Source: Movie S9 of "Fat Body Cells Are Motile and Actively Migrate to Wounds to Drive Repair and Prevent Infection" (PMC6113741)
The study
The authors use a laser to make small epithelial wounds in the ventral thorax of living Drosophila pupae, about 16-18 h after puparium formation, and film fat body cells (FBCs, large cells of the body cavity) and hemocytes (fly macrophages).

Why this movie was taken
It tests wounds when hemocytes have been genetically ablated, by srp-Gal4 driving UAS-Reaper (pro-apoptotic) with tub-Gal80ts for 16 h before wounding. Green: srp-GMA, an actin-binding reporter that labels FBCs and any remaining hemocytes. Red: Ubq>Histone-RFP, nuclei, mainly epithelial here but not epithelium-specific; bright condensed nuclei mark damaged epithelial cells, dimmer ones healthy epithelium. Two time-lapses appear one after the other: (a) a projection view, then (b) a Z-plane (side) view in a 3D grid. Clock in h:min:s; first frame 00:06:00, last frame 03:49:00. The clock may restart between parts, and its zero point is not stated. Scale bar 20 µm.

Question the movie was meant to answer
With hemocytes ablated, what do FBCs and the damaged-cell nuclei do at the wound, if anything?

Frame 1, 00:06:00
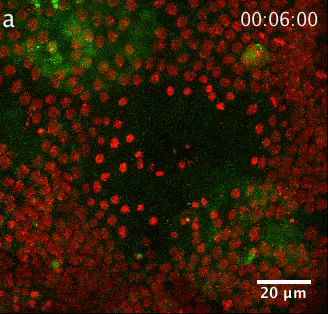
The pupal ventral thorax is covered by a one-cell-thick epithelium that seals off a hemolymph-filled cavity, where large fat body cells (FBCs) and hemocytes live. When a laser kills a patch of epithelium, the surviving neighbours normally close the gap while hemocytes crawl in and engulf the debris. Other work from this system shows that FBCs also swim to wounds, driven by actomyosin waves, where they plug the hole and help clear debris by pushing it towards hemocytes. Reaper has been used here to kill the hemocytes, so the movie asks whether FBCs still arrive without them, and what becomes of debris that no phagocyte collects.

At this point the wound is open and unplugged. A gap roughly 40-50 µm across holds only a few small nuclei and fragments, probably remains of lysed cells. Bright, compact histone-labelled nuclei ring it, marking damaged epithelial cells, while dimmer nuclei of healthy epithelium lie packed further out. Broad, hazy srp-GMA signal beyond the upper-left margin and at the lower-right edge probably comes from FBCs beneath the epithelium; none fills the gap. Hemocytes are scarce, as intended: one rounded, roughly 10 µm GMA-positive cell away from the wound may be a survivor or a dying one, and the small bright specks could be remnants.

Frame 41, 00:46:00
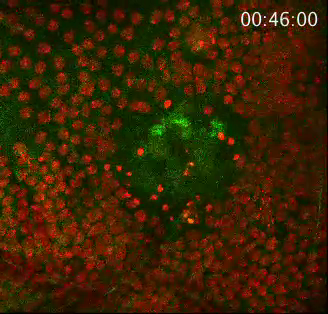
An FBC has reached the wound, so recruitment goes ahead even with hemocytes scarce. The hazy srp-GMA signal beyond the upper margin moves to the gap's upper edge by 13 min, spreads in between 19 and 26 min and occupies most of it by 39 min. That is probably one large cell moving in beneath the epithelium. The FBC near the lower edge shows transient actin patches but does not visibly take over the gap.

From about 29 min, the arriving cell concentrates actin in changing patches, which brighten from 33 min and form a broken arc along its upper side by 46 min. Damaged nuclei there had drifted inward with the contracting epithelium. One reverses after about 27 min and by 46 min lies some 10 µm further out, close to the actin and beyond where it was at 19 min, while healthy nuclei at that margin move about 4 µm inward. The FBC is probably pushing debris outward with actin-rich lamellipodia or protrusions, though passive displacement by its bulk could contribute. Small fragments remain near the centre, and no hemocyte is seen collecting debris.

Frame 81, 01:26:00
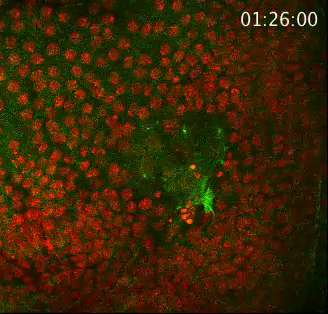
The FBC now fills the gap and keeps redistributing its actin around its margin, apparently working on one stretch of wound edge after another. GMA patches shift from the upper edge to the right by 53-59 min, then build a broad fan at the lower right from 66 min that is narrow and spiky by 86 min, while the upper patches dwindle to spots. This probably reflects local assembly and disassembly of lamellipodial actin rather than movement of the whole cell.

Damaged nuclei at the upper and left margins move outward by a few nuclear diameters by 59-66 min, against inward-moving healthy nuclei, which strengthens the case for active pushing. Clearance is uneven: two central fragments barely move, and a compact cluster at the lower edge stays put and looks fuller. Its debris may be piling up uncollected, although its GMA overlap leaves a surviving, debris-laden hemocyte possible. Meanwhile the epithelium narrows the gap, so closure continues with hemocytes scarce.

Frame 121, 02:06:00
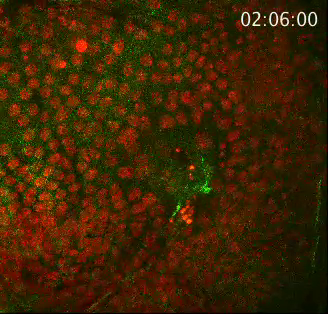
The epithelium keeps closing over the FBC while debris at the wound goes largely uncollected. Healthy nuclei advance from the upper and left margins into former wound space, and the FBC's hazy srp-GMA signal shrinks with the gap. The FBC's lower-right actin narrows to a strip by about 94 min, but spreads again into a broad patch at 99-106 min before thinning to a ragged, bracket-like edge by 113-126. The cell is therefore still building actin at this stretch of margin as well as losing it, and its withdrawal begins only after this second burst. A thin actin strand beside the debris cluster also strengthens from about 93 min.

That actin moves little debris: the lower cluster stays put beside it and central fragments persist, so pushing now looks weak or local.

From about 96 min, rounded bodies with strong histone signal, some GMA-positive, appear above the wound and change position between frames. They could be dying or surviving, debris-laden hemocytes, or dead cells drifting in hemolymph. None is seen reaching the wound, so they give no evidence of phagocytic clearance there.

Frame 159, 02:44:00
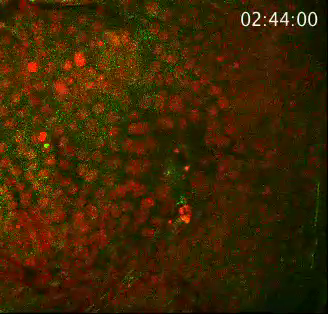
The epithelium goes on narrowing the wound, though it has not visibly finished closing it, and the FBC is losing most of its actin there. Healthy nuclei from the left and right converge until the nucleus-free strip is about 20 µm wide at 164 min, with the FBC's hazy srp-GMA signal reduced to a faint patch inside it. The epithelial edge itself is not labelled, so thin cell fronts may already reach further in. The cell dismantles its actin mostly in sequence: the lower-right bracket is still strong at 139 min but nearly gone by 145, while the strand beside the debris cluster stays bright until about 155 min, then shrinks to a thin arc over the cluster. A faint arc also flashes at the upper fragment at 153-155 min, so assembly has not wholly stopped. This fits protrusions losing their edge as the gap narrows. The cell is not seen swimming away, so it may be retracting, detaching or simply being covered.

Debris remains. Two small central fragments persist, and the lower cluster stays put and becomes a compact, rounded mass. Narrowing tissue may have squeezed it, or a surviving phagocyte may have packed it.

Histone-rich bodies away from the wound shift in varying directions without homing to it, which favours drift in hemolymph. From 145 min a few small GMA-bright bodies also appear far from the wound, possibly hemocyte remnants or rare survivors; none reaches the debris.

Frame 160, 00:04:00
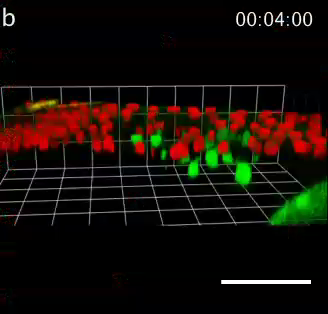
The movie now restarts in side view, early after wounding, so this is a return to the open-wound state and not a sequel to closure; it may even be a different wound. The epithelium forms a roof of nuclei over the body cavity. Its nuclei are sparser and more scattered in depth toward the centre-right, probably where cells were killed, with some nuclei hanging lower, perhaps dislodged from the damaged layer.

An FBC, strongly srp-GMA-positive and only partly in view, lies well below and to the side of this region, separated from it by unlabelled space that is presumably hemolymph. It has not plugged the wound. Its position would allow an approach through the cavity, but one frame shows no movement.

Several separate GMA-positive bodies, roughly 2-5 µm across, sit under the wound region, mostly without histone signal. They are small for intact hemocytes, so probably remnants of Reaper-killed cells, though a few survivors cannot be excluded.

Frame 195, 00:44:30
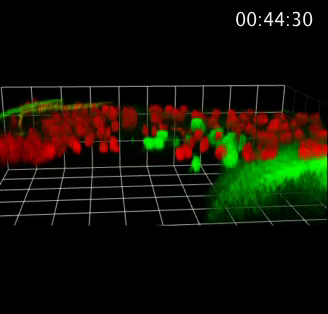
The FBC crosses the hemolymph space and presses against the underside of the epithelium, so in side view too, recruitment goes ahead with hemocytes depleted. It rises and spreads between 4 and 17 min, roughly 10 µm, then stays apposed beneath the right side of the damaged region. That fits swimming, though only part of the cell is in view and spreading may contribute.

Once in contact, it reorganizes its actin. GMA is scattered in bright blotches at 17-26 min, then concentrates by 35 min into a cortical band facing the epithelium, probably lamellipodial actin at the contact. Its free edge pulls back slightly by 44 min, but the contact holds. Histone-positive nuclei along its upper surface shift only a little, so pushing is not yet clear.

Small GMA bodies had clumped by 10 min, and one clump beside the FBC becomes a column. Another appears to ring a nucleus from about 26 min. My earlier reading of them all as remnants may be too firm: this could be a surviving hemocyte holding debris, or overlap in depth.

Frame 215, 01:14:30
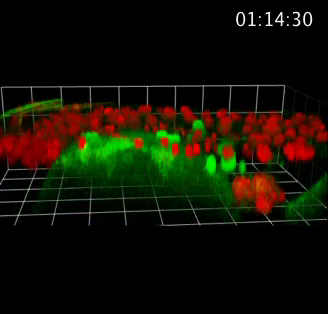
A second FBC comes up beneath the damaged region while the first one leaves, so a contact can be given up and another cell can still arrive without a normal hemocyte population. The first cell's free edge folds inward by 49 min. It withdraws by 55, bulges back into view at 56 and re-extends from 59 to 64, then is almost out of view by 74. The newcomer appears deep in the cavity at 56 min, rises against the epithelium by 62-64 and flattens along it by 70, probably after swimming in. It settles on the neighbouring part of the damaged region and not on the stretch the first cell had touched, so this is an arrival beside a departing cell, not yet a replacement at the same spot. Its srp-GMA then gathers in patches facing the epithelium, probably lamellipodial actin.

As the second FBC spreads, small GMA bodies and nuclei near its advancing side shift by about a nuclear diameter in the same direction, supporting debris pushing, though its bulk could contribute. A GMA-cupped nucleus farther along moves much less.

A lobed, histone-rich, partly GMA-positive cluster appears between the FBCs at 62-64 min and lies deeper by 74, probably drifting dead cells.

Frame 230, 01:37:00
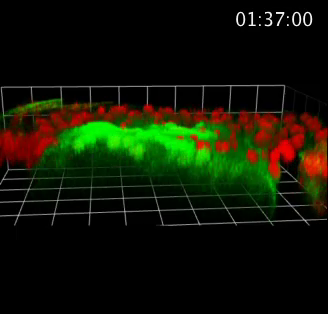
The second FBC broadens its contact with the epithelium and extends beneath the damaged region, carrying debris ahead of it and by 97 min reaching part of the stretch the first FBC had touched. Its GMA patches merge by 86 min into a thick band facing the epithelium, domed at one end, which about doubles in length between 80 and 97 min and is probably lamellipodial and cortical actin. Its opposite edge advances steadily.

Debris moves outward on both sides: a nucleus at the domed end slides away from the centre by 86 min, while those on the advancing side shift the opposite way. The GMA-cupped nucleus, nearly static earlier, starts moving as the FBC edge reaches it. These opposing movements strengthen the case for pushing, though spreading bulk could still contribute. The nucleus's GMA cup becomes indistinguishable from the FBC and the neighbouring small body is no longer distinct by 95 min, so engulfment by a hemocyte is unproven.

The histone-rich cluster rises to the epithelium by 82 min, wedged between both FBCs, then moves off intact ahead of the second, perhaps shoved or drifting. The first FBC briefly re-extends, then leaves view. Some strongly histone-labelled nuclei remain at the advancing edge, displaced but uncollected.

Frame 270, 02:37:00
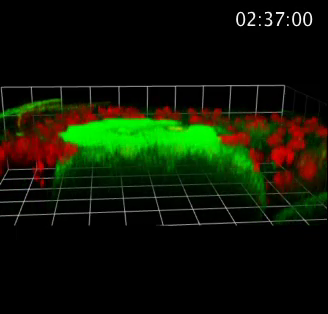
The second FBC sweeps debris off its upper surface and over its flank into the body cavity, then consolidates into a plug. A row of strongly histone-labelled nuclei at its advancing edge travels outward from 97 min, slides down the shoulder by 121 and trails along the lower flank at 124-127 before passing out of the imaged depth. Such ordered movement along the cell's edge is the clearest support for pushing in this view, and it suggests that some debris can be shed into the hemolymph without a phagocyte. Small histone-positive bodies also hang below the epithelium at the opposite flank from about 113 min. Clearance is incomplete: a flat histone-positive sliver on the FBC's upper surface hardly moves, and other strongly labelled nuclei stay at epithelial level beside the cell.

Meanwhile the cell's GMA patches merge into a continuous, sharp-rimmed plate by 127 min that brightens by 157, probably cortical and lamellipodial actin across the epithelial gap. The FBC's lower flank draws in between about 116 and 130 min, just as the nuclei pass it, but the plate does not narrow, so closing epithelium is not yet visibly confining the plug.

A rounded GMA-positive body rides at the FBC's advancing tip at 98-112 min, and one, perhaps the same, lies beside the remaining nuclei at about 120-142 min. It could be a surviving hemocyte or a remnant; no engulfment is visible. Another GMA-positive structure, perhaps a third FBC, appears deep in the cavity by about 142 min but makes no contact.

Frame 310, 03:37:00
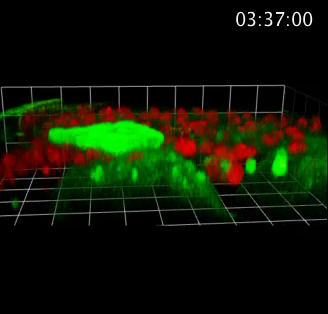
The second FBC gives up the side of the wound it had earlier swept, then extends again on the other. Its dense srp-GMA plate keeps its full width until about 176 min and loses nearly 40% of it between then and 190, all from one side. From 194 min a narrow arm of actin reaches out from the opposite edge, appears separate at 199 and joins the plate by 202, bringing its span back to about four-fifths of the original before part is withdrawn by 217. The plug's edge is therefore being rebuilt, not simply squeezed shut by the epithelium. Its dimmer body narrows beneath from about 160 min.

Epithelial nuclei occupy the vacated region, but strongly histone-labelled debris also follows the retreating edge inward, starting slowly at 157 min and moving about 10 µm by 188. Debris pushed to the margin has therefore not been disposed of. The sliver on the FBC's upper surface stays where it was as the actin withdraws, remaining as faint fragments, so it was probably attached to tissue above rather than to the FBC.

Two or three rounded GMA-positive bodies appear beside this debris from about 173 min and persist; they could be surviving hemocytes or remnants, and contact with nuclei does not establish engulfment. Other GMA patches come and go along the FBC's own flank at 173-185, 200-206 and 215-217 min, which fits transient cortical actin.

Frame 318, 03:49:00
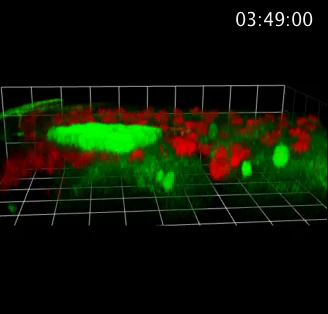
The second FBC holds its plug to the end of the movie while its body pulls in beneath, so FBCs can cover a wound for hours without a normal hemocyte population. The dense srp-GMA plate stays bright, but one edge retracts by about a tenth of its width by 221 min and has largely regained it by 227. This looks like renewed edge remodelling, not release.

The FBC's flank is more dynamic. Its shallow slope steepens and draws inward from 218 to 221 min as GMA patches brighten along it, merge into a column by 227 and shrink to two spots by 229. Their speed and position on the cell's own surface suggest local cortical actomyosin contraction, perhaps a start at detaching, though the plug does not move.

Strongly histone-labelled debris shifts only slightly and remains beside the FBC. The two rounded GMA-positive bodies farther out do not visibly engulf it, so this debris is displaced but not cleared.

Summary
The pupal epithelium narrows its wound from the edges while large FBCs press against the gap from the body cavity, here with hemocytes scarce. In the projection view, an FBC reaches the gap by 13 min and occupies most of it by 39. It concentrates srp-GMA, probably lamellipodial actin, at successive stretches of margin from 33 to 86 min, while some damaged nuclei move 10-15 µm outward against the inward-moving healthy ones. Actin at the lower-right margin spreads once more at 99-106 min, then breaks up. By 164 the nucleus-free strip is still about 20 µm wide, with debris in it.

The side view restarts near 4 min and is almost certainly another wound, because its frame interval and its sequence of FBC arrivals differ. A first FBC makes contact by 17 min but leaves between 49 and 88, with brief returns. A second rises beside it by 62-64, displaces nuclei along its advancing edge, carries a row of them down its flank by 127, and by then forms a dense actin plate. The plate loses nearly 40% of its width at 176-190 min, re-extends on the other side by 202 and still covers part of the wound at 229.

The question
The movie answers partly. FBCs still arrive, cover the gap and remodel actin with hemocytes scarce (projection 13-106 min; side view 4-17 and 56-229). They probably also push damaged nuclei aside: the best evidence is outward movement against closure at 27-71 min in projection, and opposite movements on the two sides of the FBC, then ordered travel along its flank, at 74-127 min in side view. Displacement by the cell's bulk remains possible.

Some debris leaves view in the cavity, but much is moved without being cleared, as the lower cluster (106-164 min) and nuclei beside the plug (217-229) show. That fits hemocytes normally finishing the job; in pupal wing wounds they phagocytose necrotic debris [PMC6101747]. This movie has no control of its own. In a companion movie with hemocytes, they crowd the wound early, and refill the site as the FBC's plug shrinks and the cell moves off by about 130 min. Here no such influx is seen and one FBC is still in place at 229, but these are single wounds with different markers, and a few GMA-positive bodies could be surviving hemocytes.

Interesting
First, one FBC left as another arrived beside it and later spread over part of the same stretch (49-97 min). Contact may be reversible, with an open wound continuing to recruit, or the second cell may displace the first. It may also be chance, since FBCs swim in random walks through unwounded pupae [PMC12148041]. The exchange is clear, its cause is not. Photoconverting individual FBCs and counting exchanges with and without hemocytes would test this.

Second, the FBC's actin moved around the wound margin in sequence (46-86 min in projection), then flared again at the last stretch, beside the debris cluster (99-106). It could be a cortical wave or a response to local debris or open edge. I am confident of the sequence, not of the cause. Fast imaging of actin and myosin, with debris ablated or added locally, could separate these.

Third, swept debris met two fates: one row of nuclei was carried down the flank and out of view (106-128 min), while other debris moved back inward as the plug withdrew (157-188 min). Debris may be shed into the hemolymph where it is free and spring or be dragged back where it is tethered or caught by closing epithelium, so phagocytes may be needed for the second kind. Confidence is moderate, from one wound. Tracking debris and basement membrane, with and without hemocytes, and blocking epithelial closure would help.

